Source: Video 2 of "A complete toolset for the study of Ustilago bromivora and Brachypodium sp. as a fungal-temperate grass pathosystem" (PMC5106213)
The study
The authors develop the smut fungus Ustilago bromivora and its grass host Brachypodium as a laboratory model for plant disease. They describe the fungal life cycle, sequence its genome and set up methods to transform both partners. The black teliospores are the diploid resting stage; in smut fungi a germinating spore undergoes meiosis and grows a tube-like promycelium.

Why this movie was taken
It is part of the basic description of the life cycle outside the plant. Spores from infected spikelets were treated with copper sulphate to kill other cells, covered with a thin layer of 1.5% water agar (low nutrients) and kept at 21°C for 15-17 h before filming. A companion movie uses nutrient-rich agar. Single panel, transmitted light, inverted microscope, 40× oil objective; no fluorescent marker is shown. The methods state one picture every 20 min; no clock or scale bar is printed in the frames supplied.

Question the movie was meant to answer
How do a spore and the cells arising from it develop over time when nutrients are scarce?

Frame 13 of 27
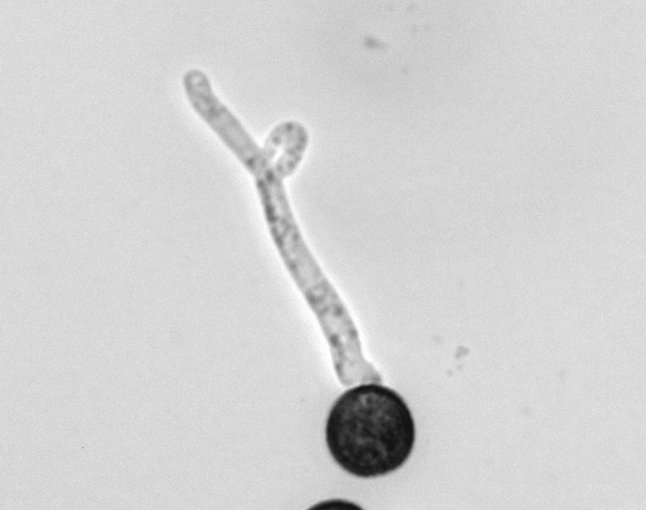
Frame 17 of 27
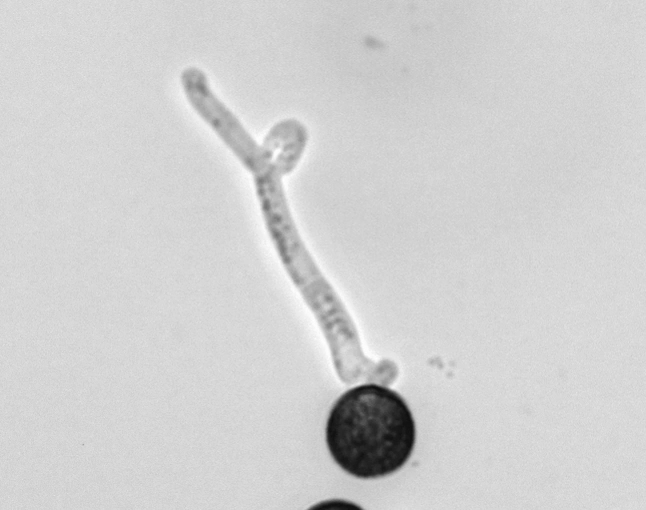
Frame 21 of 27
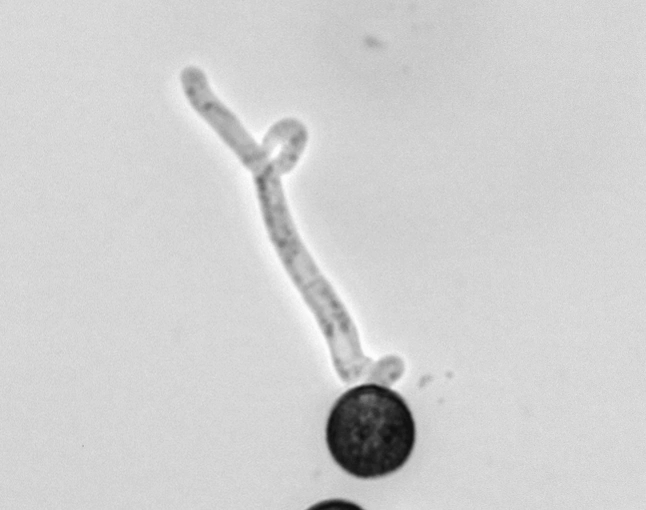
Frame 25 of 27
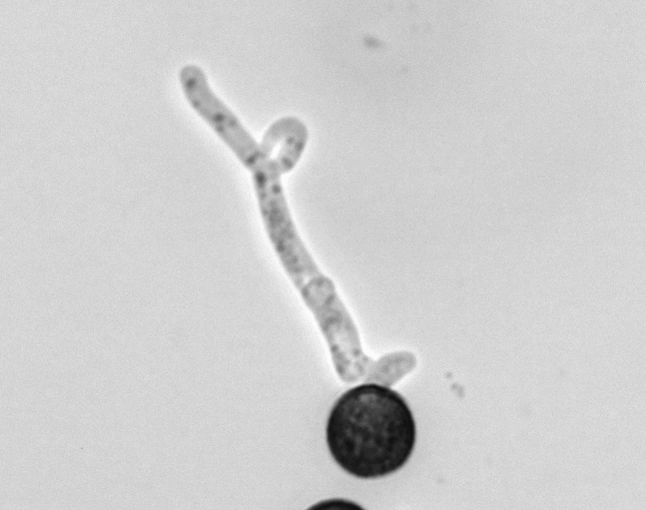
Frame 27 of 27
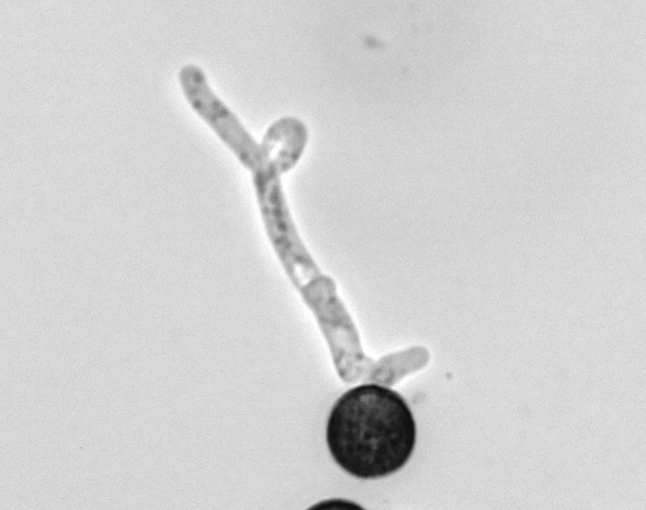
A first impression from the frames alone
The septum becomes domed toward the outer cell while a shoulder bulges beside it. Seen: a nearly flat line in frame 21 becomes a rounded dome with a flank shoulder in frames 22-25, and the spore-side cell protrudes past the tube outline by frame 27. Inference: unequal turgor would bend the shared wall toward the weaker cell, but turgor alone need not bulge the side wall, so local wall softening at the distal end of the cell is also likely. The shoulder sits just behind a septum, as the spore-side limb of the loop appeared to, so it may be the first step of another mating or budding outgrowth without a matching lobe from the neighbour.

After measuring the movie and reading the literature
A cell bulges sideways beneath a cross-wall
In one germinating smut spore, the tube cell nearest the spore slowly pushed out one flank just behind its end wall, which may be the start of a bud, although the movie ends before any bud forms.

The cause of this event cannot be tested here. There is no z-stack, marker or pressure test, the movie stops before the bulge becomes anything, and there is no second low-nutrient movie. The count is one cell in one tube (1 of 1).

The tube shows a tip cell, a middle cell and a cell next to the spore. The first two form the loop described by the authors. The finding concerns the septum between the middle and spore-side cells.

The shoulder is real. Width just behind this septum is 28.4 +/- 0.3 px in frames 14-21 and climbs to 32.9 px by frame 27, on the right flank only. In a second count, three bands behind the septum gained 1.8-4.1 px, the other eight 0.2-1.3 px, and an earlier null period -0.9 to +0.7 px. The method also detects the start of the mating loop at frame 7. Whole-stage drift and defocus are excluded, though tilt of the tube is not. At one picture every 20 min (Methods), the growth takes about 100 min.

The dome is not established. Its arch is 0.5-1.1 px before, 1.8 and 1.1 px at frames 25-26 and 0.6 px at frame 27, and the trace failed in frames 22-24, when the dome was said to form. Much of the rounded look is the septum's right end running into the shoulder.

Unequal pressure is a weak first cause: the pale area in the middle cell appears after the shoulder, and that cell does not narrow. It does widen slightly, so not all change is confined to the spore-side cell.

Local side-wall growth is the better inference. Free cells bud at the side of the tip, and the loop also began beside a septum, on the same flank. But the loop's flank moved about as far in one frame as the shoulder did in six, and no partner lobe appears, so a bud or branch is likelier than a second mating attempt.

Video 1 does not show the same event (0 of 1 movies). Of two septa scored, one has swelling on the opposite side and one has bud-like bodies of unresolved origin. Clamp-forming fungi make pegs just behind a septum. The source paper's text and figures for this experiment do not show the shoulder. It is a small, genuine event, probably of a familiar kind.

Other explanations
1. Mating outgrowth towards the already mated middle cell (15%, included in the 70% above). For: same position and flank as the loop. Against: the loop flank moved about 4.7 px in one frame and was a full lobe by frames 8-9, while the shoulder gained about 4.5 px in six frames; no answering lobe.
2. Pressure difference, with the outer cell weaker (15%). For: pale area in the outer cell and a slightly rounded septum in frames 25-26. Against: pale area comes at frame 25, shoulder at 22; a smaller pale patch in frames 9-12 came with no shoulder; outer cell did not narrow, it widened slightly. A small pressure share is not excluded.
3. Rounding of cell ends as septal walls mature (10%). For: Video 1 shows constriction or swelling at 2 of 2 scored septa, and the septum looks sharper late on. Against: only one flank moves here.
4. Focus, tilt or drift (5%). For: the tube's own focus and any roll about its axis cannot be measured. Against: stable spore registration and sharpness, local graded change.

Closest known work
PMC5106213 (source, opened) is nearest: it reports the mating loop between adjacent tube cells and that free cells bud at the side of the tip. What is left as new is only one unreported shoulder in the spore-side cell, beside a septum to an already mated cell.
PMC10287680 (opened, passages): in a mushroom, the cell behind a septum forms a side peg where a clamp cell touches it. Same: growth just behind a septum. Differs: no touching cell is seen here.
PMC3098242 (opened, passages): Ustilago maydis filaments leave empty, collapsed sections behind septa. Differs: the outer cell here is neither empty nor collapsed.
PMC8567612 (opened, passages): intratetrad mating in a yeast; background only.
PMC7559581 (opened, passages): U. hordei infection; no septum shoulder found.

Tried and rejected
Pre-existing width step: rejected, no local step in frames 13-20. Whole-stage drift or defocus: rejected; tube tilt is not testable. First flank measurement was clipped at 22 px and replaced (then 16). First septum trace was unreliable; the second is used only where stable. Placebo bands in tip and middle cells were too noisy to use; those near the septum were usable. Pressure as first cause is not supported by the order of events. Searches found no report of this event; older smut monographs are not in this collection, so absence from them is untested.

